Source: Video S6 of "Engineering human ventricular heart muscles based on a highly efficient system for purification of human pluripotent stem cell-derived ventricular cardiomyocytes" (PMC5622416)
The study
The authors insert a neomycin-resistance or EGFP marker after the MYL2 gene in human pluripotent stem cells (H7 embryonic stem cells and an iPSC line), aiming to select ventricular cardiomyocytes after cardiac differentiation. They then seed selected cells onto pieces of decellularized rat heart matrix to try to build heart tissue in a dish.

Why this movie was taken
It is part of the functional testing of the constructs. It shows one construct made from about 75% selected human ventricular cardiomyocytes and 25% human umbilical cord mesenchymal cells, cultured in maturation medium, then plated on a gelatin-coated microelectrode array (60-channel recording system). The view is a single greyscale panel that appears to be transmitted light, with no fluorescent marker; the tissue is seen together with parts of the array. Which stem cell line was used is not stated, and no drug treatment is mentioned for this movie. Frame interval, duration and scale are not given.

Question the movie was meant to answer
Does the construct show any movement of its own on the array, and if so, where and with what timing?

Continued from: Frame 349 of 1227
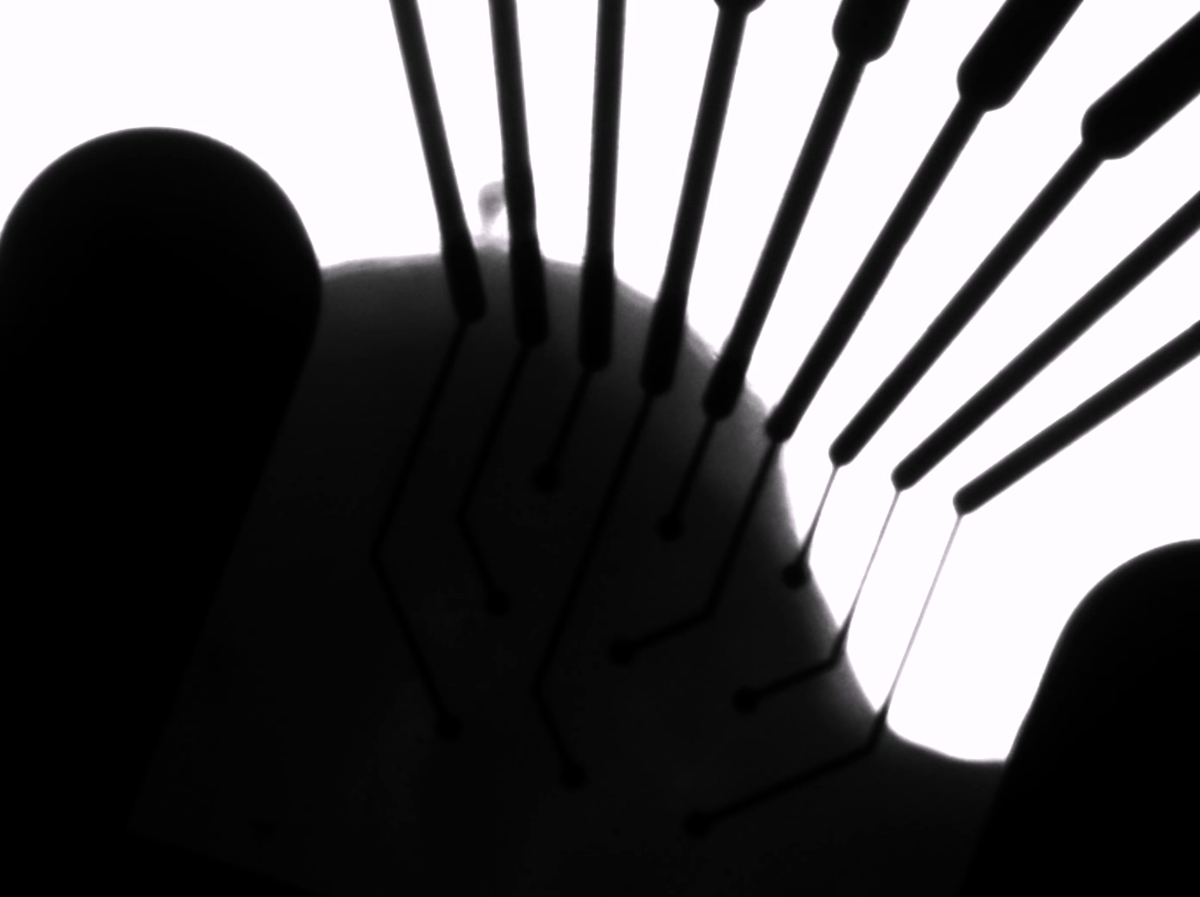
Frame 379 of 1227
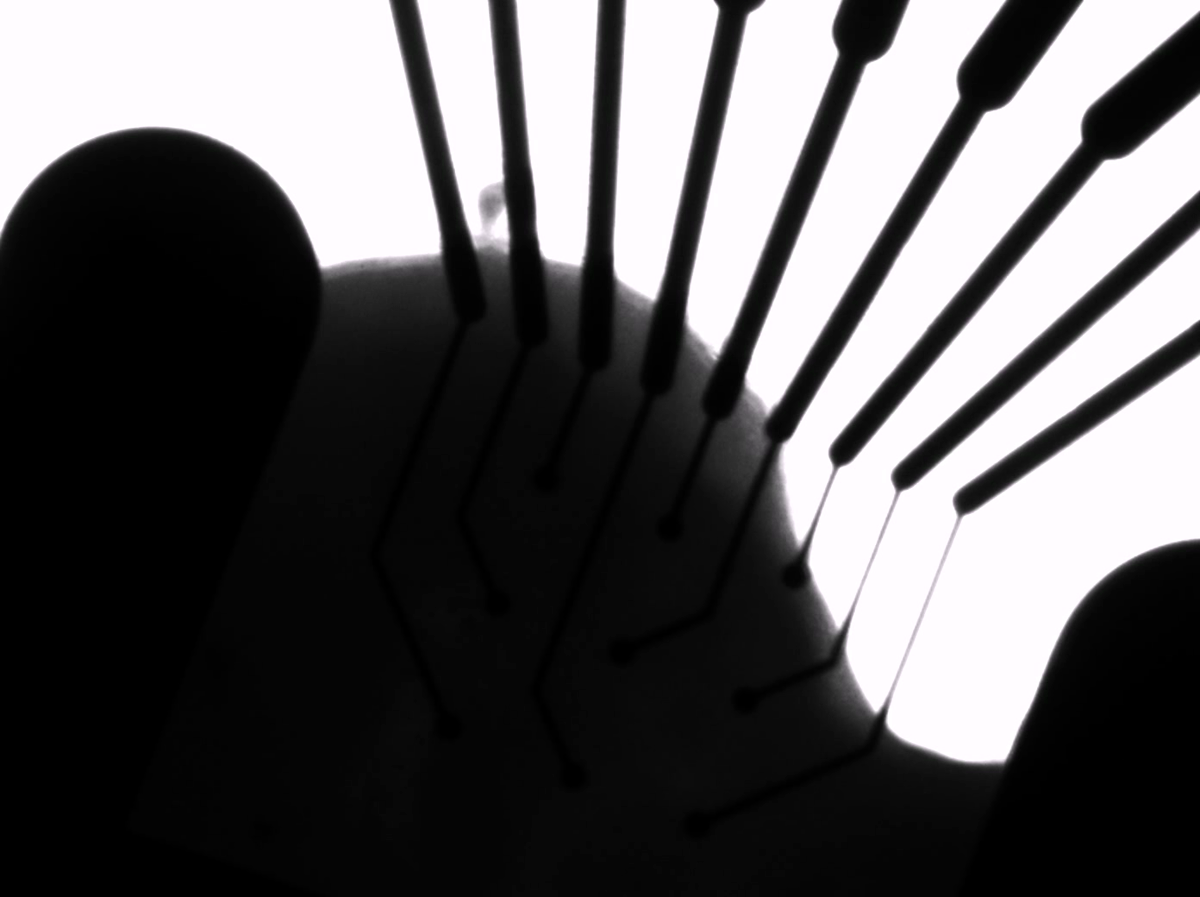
The muscle continues to relax. Between the two exposures of this interval the concave margin by the far hold-down gives up nearly three quarters of the displacement it still held at frame 349, and the flank draws in as well, while the wisp and upper margin, which had recovered earlier, change little. The grain of the rim sharpens toward its resting appearance. Relaxation is thus a staged process that runs on past the first recovery of the wisp. Slow calcium removal in the lower tissue or viscous recoil of the matrix would both look like this.

No second twitch follows, so there is no sign of a rapid burst or an after-contraction. If the pause after the opening beat were repeated, the next contraction would come at about frames 600 to 625, give or take one exposure interval; one interval is a weak basis for that guess.

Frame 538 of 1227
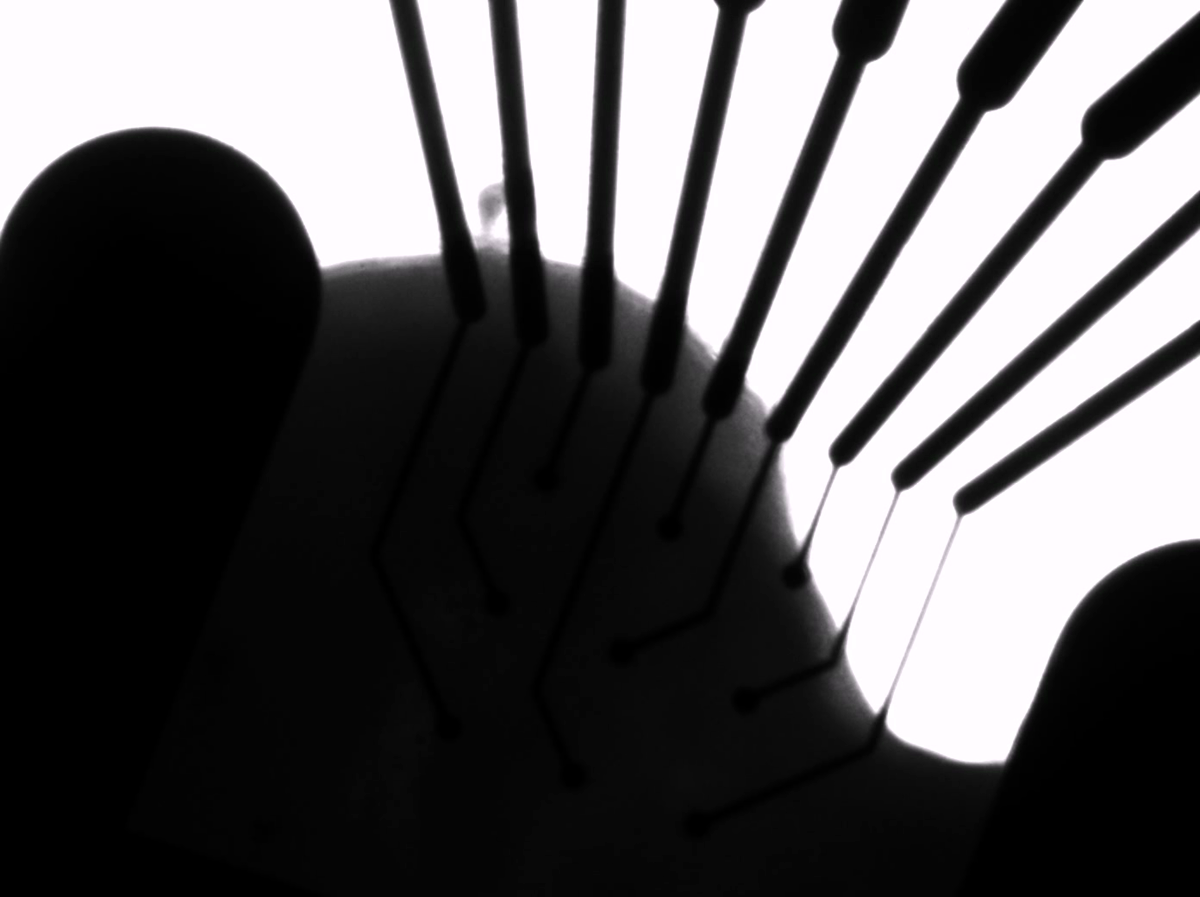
The muscle completes its relaxation and then rests. The concave margin and flank creep the last small distance inward by diminishing steps, as they did after the opening beat, and settle at the same resting outline, while the wisp keeps its stalk and the rim its grain. Calcium clearance and the elastic matrix therefore bring the tissue back to a stable length, with no growing contracture and no slipping under its hold-downs.

No exposure in this stretch shows a contraction, and the unbroken decline makes an unseen beat of similar strength unlikely, since it would have left a fresh tail of displacement. Pacemaking cells are probably drifting slowly to threshold. A regular rhythm would not bring the next beat until after about frame 600, so this quiet neither supports nor weakens one.

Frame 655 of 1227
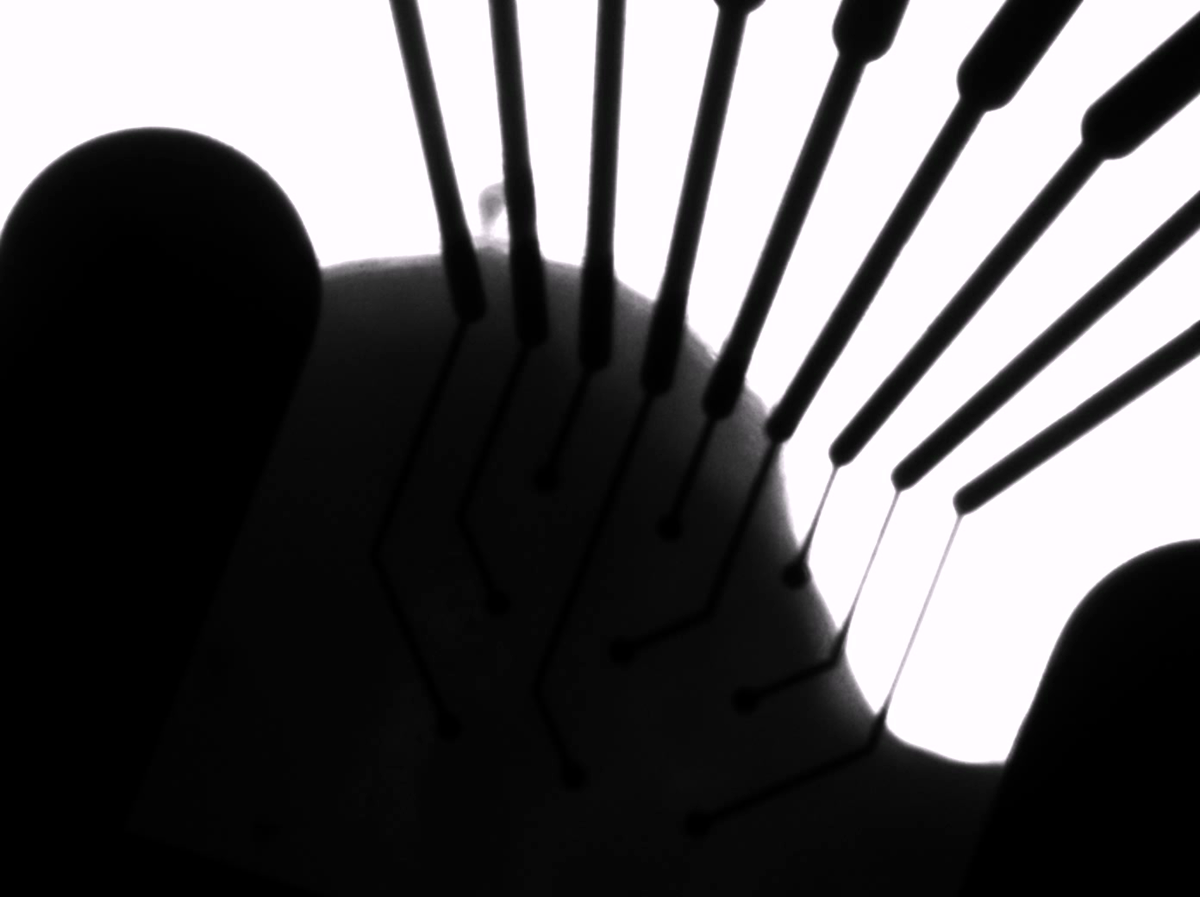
The muscle stays at rest through the time when a regular rhythm might have brought another beat. The wisp keeps its full stalk, the flank and the concave margin by the far hold-down hold their resting positions, and the rim stays crisp in every exposure.

A comparable beat hidden between exposures is unlikely, because after both earlier beats the concave margin stayed measurably displaced for several exposures, and here it does not move. The pause has therefore now lasted a little longer than the one before it, by roughly one exposure interval, which is also the limit of the timing. The interval may simply vary, as it can when only a few myocytes drift to threshold and must excite a large, electrically loading mass of coupled cells; that mechanism is speculative here. Resting length is stable, with no residual tension visible at the edge.

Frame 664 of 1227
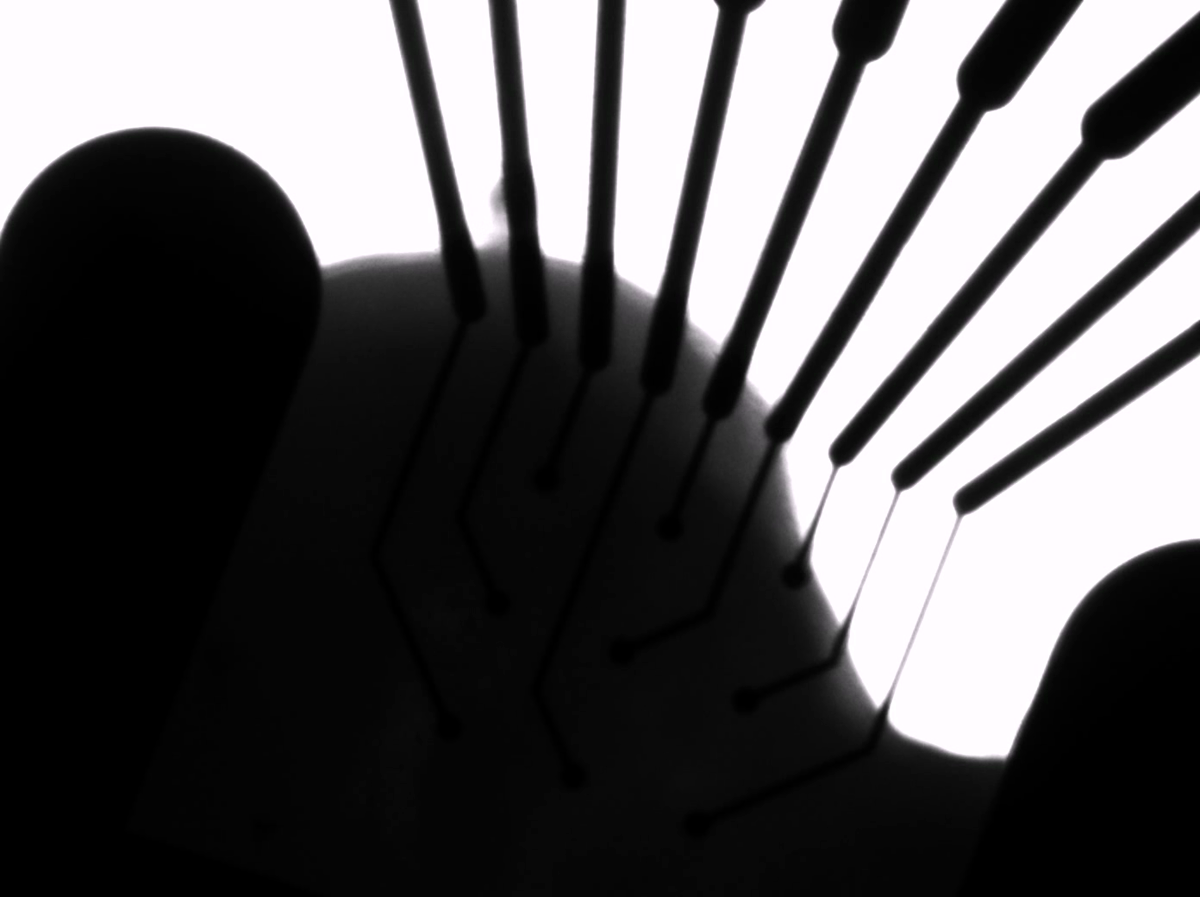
The muscle contracts again, with the same pattern as before. At frame 661 it is still at rest; in the next exposure, by frame 664, the wisp has swung behind its electrode lead, the upper margin and flank have moved outward, the concave margin by the far hold-down has advanced and the rim has lost its grain. The concave margin goes about 1.6 times as far as at frame 316 but the upper margin only about 1.2 times. That pattern fits an exposure caught nearer the peak, after the lower tissue has joined in, better than a uniformly stronger beat, though both are possible.

The rise happened somewhere between two exposures, so its abruptness on screen does not measure how fast calcium release and shortening were. Separated edges move within that same step, consistent with coupled myocytes, although the matrix could carry a local pull.

This contraction appears 348 frames, or eleven exposures, after the previous one, against about ten from the opening picture to frame 316. Given an uncertainty of about one exposure on each interval, the slow firing has so far been close to regular.

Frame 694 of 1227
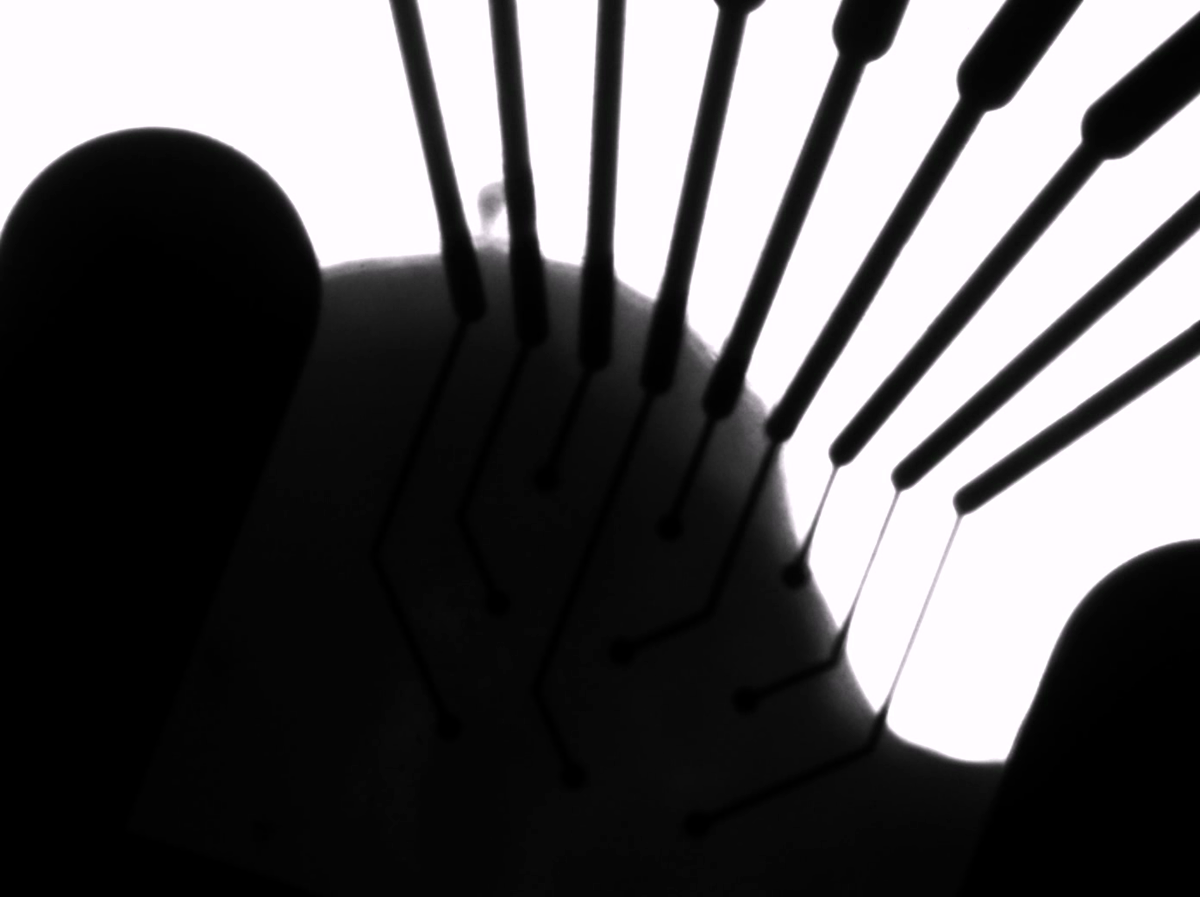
The muscle has largely relaxed. By the next exposure the wisp is back on its stalk and the upper margin has recovered about nine tenths of its displacement, while the flank and the concave margin by the far hold-down still keep roughly a quarter of theirs. The grain of the rim is sharper again. The same order of recovery, upper margin ahead of lower, followed the previous beat.

Calcium is probably being returned to the sarcoplasmic reticulum and expelled by sodium-calcium exchange, so cross-bridges detach and the strained matrix and titin pull the tissue toward its resting length. The return of separated edges after the same outward movement makes a repeatable contraction the best reading. Only one contracted exposure was recorded, so the twitch is short compared with two exposure intervals but cannot be timed more closely.

If the last interval is repeated, the next beat should appear near frame 1012, give or take about 30 frames; an earlier or later one would point to irregular pacemaking.

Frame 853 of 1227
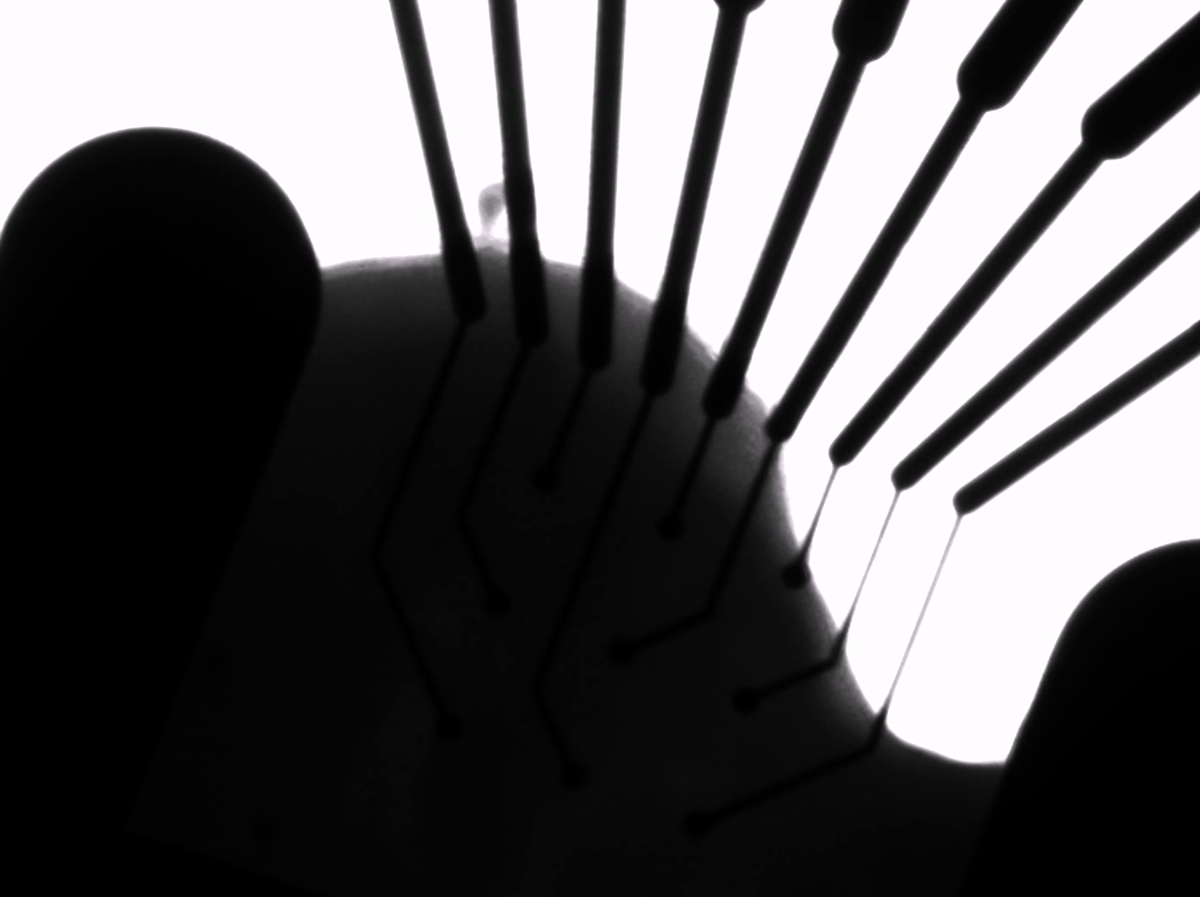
The muscle finishes relaxing and rests, with no early beat. Over the first few exposures the concave margin by the far hold-down and the flank creep inward by shrinking steps, from about a quarter of the contracted displacement to almost none, while the wisp stays on its stalk and the rim stays sharp. The tail resembles those after the earlier beats, so the tissue returns to one resting length by much the same process, probably slow calcium removal, viscous matrix recoil or both.

The decline is smooth in every exposure, which makes a hidden beat of similar strength unlikely, though a weaker local twitch could escape. By frame 853 about 190 frames have passed since the last contraction, just over half of the previous interval. That fits slow firing from a few cells drifting toward threshold but does not test its regularity.

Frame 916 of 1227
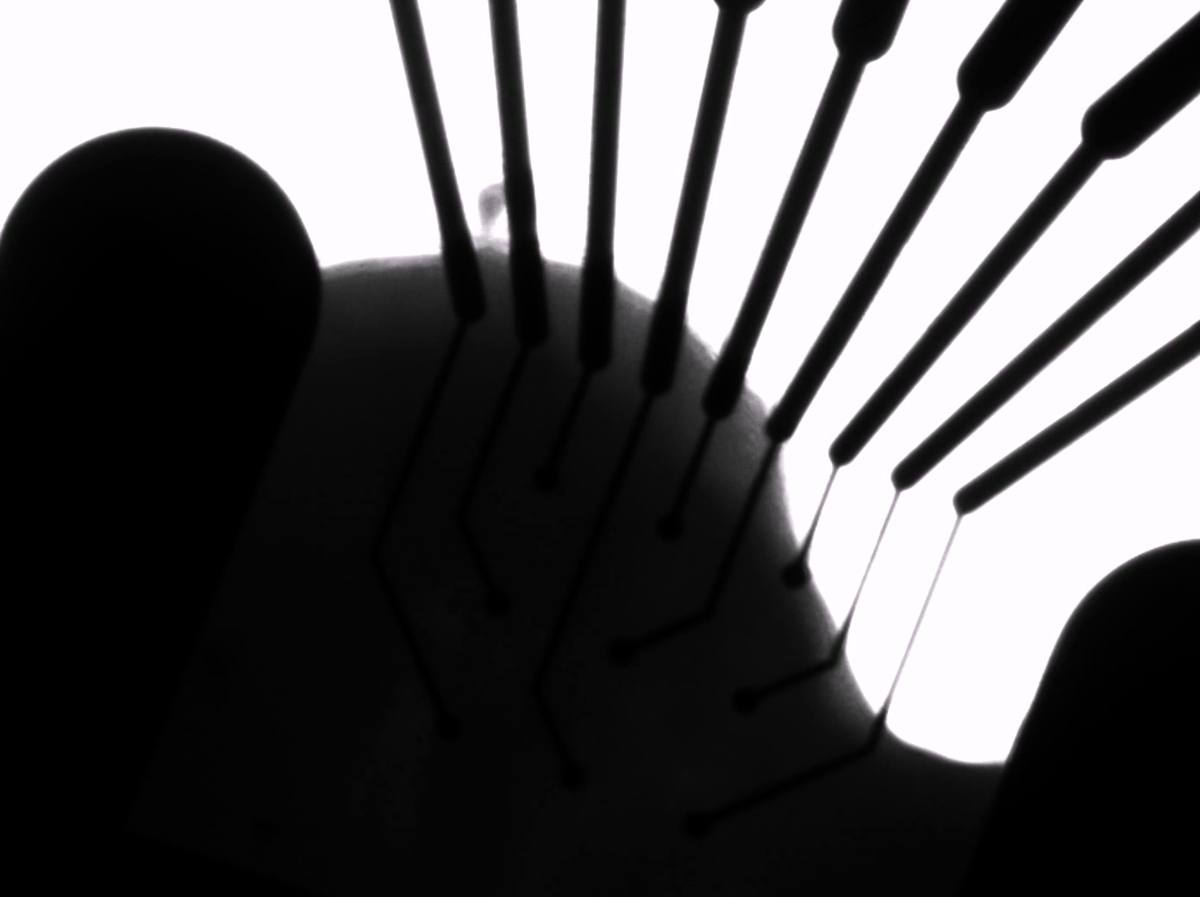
The muscle remains in diastole, with no visible change. The wisp stays out on its full stalk, the flank and the concave margin by the far hold-down have reached their resting positions, and the rim stays sharp.

By frame 916 about 252 frames have passed since the last contraction appeared, roughly 70% of the previous interval, and no premature beat has been seen. Every exposure in this stretch is at rest and the margin carries no fresh displacement, so a comparable twitch between exposures is unlikely. The tissue probably keeps cytosolic calcium low while a few pacemaking cells drift toward threshold, though outline reports only tension and cannot show that drift. The stable resting length again argues against calcium overload or growing contracture. The test of regularity is still ahead, near frame 1012.

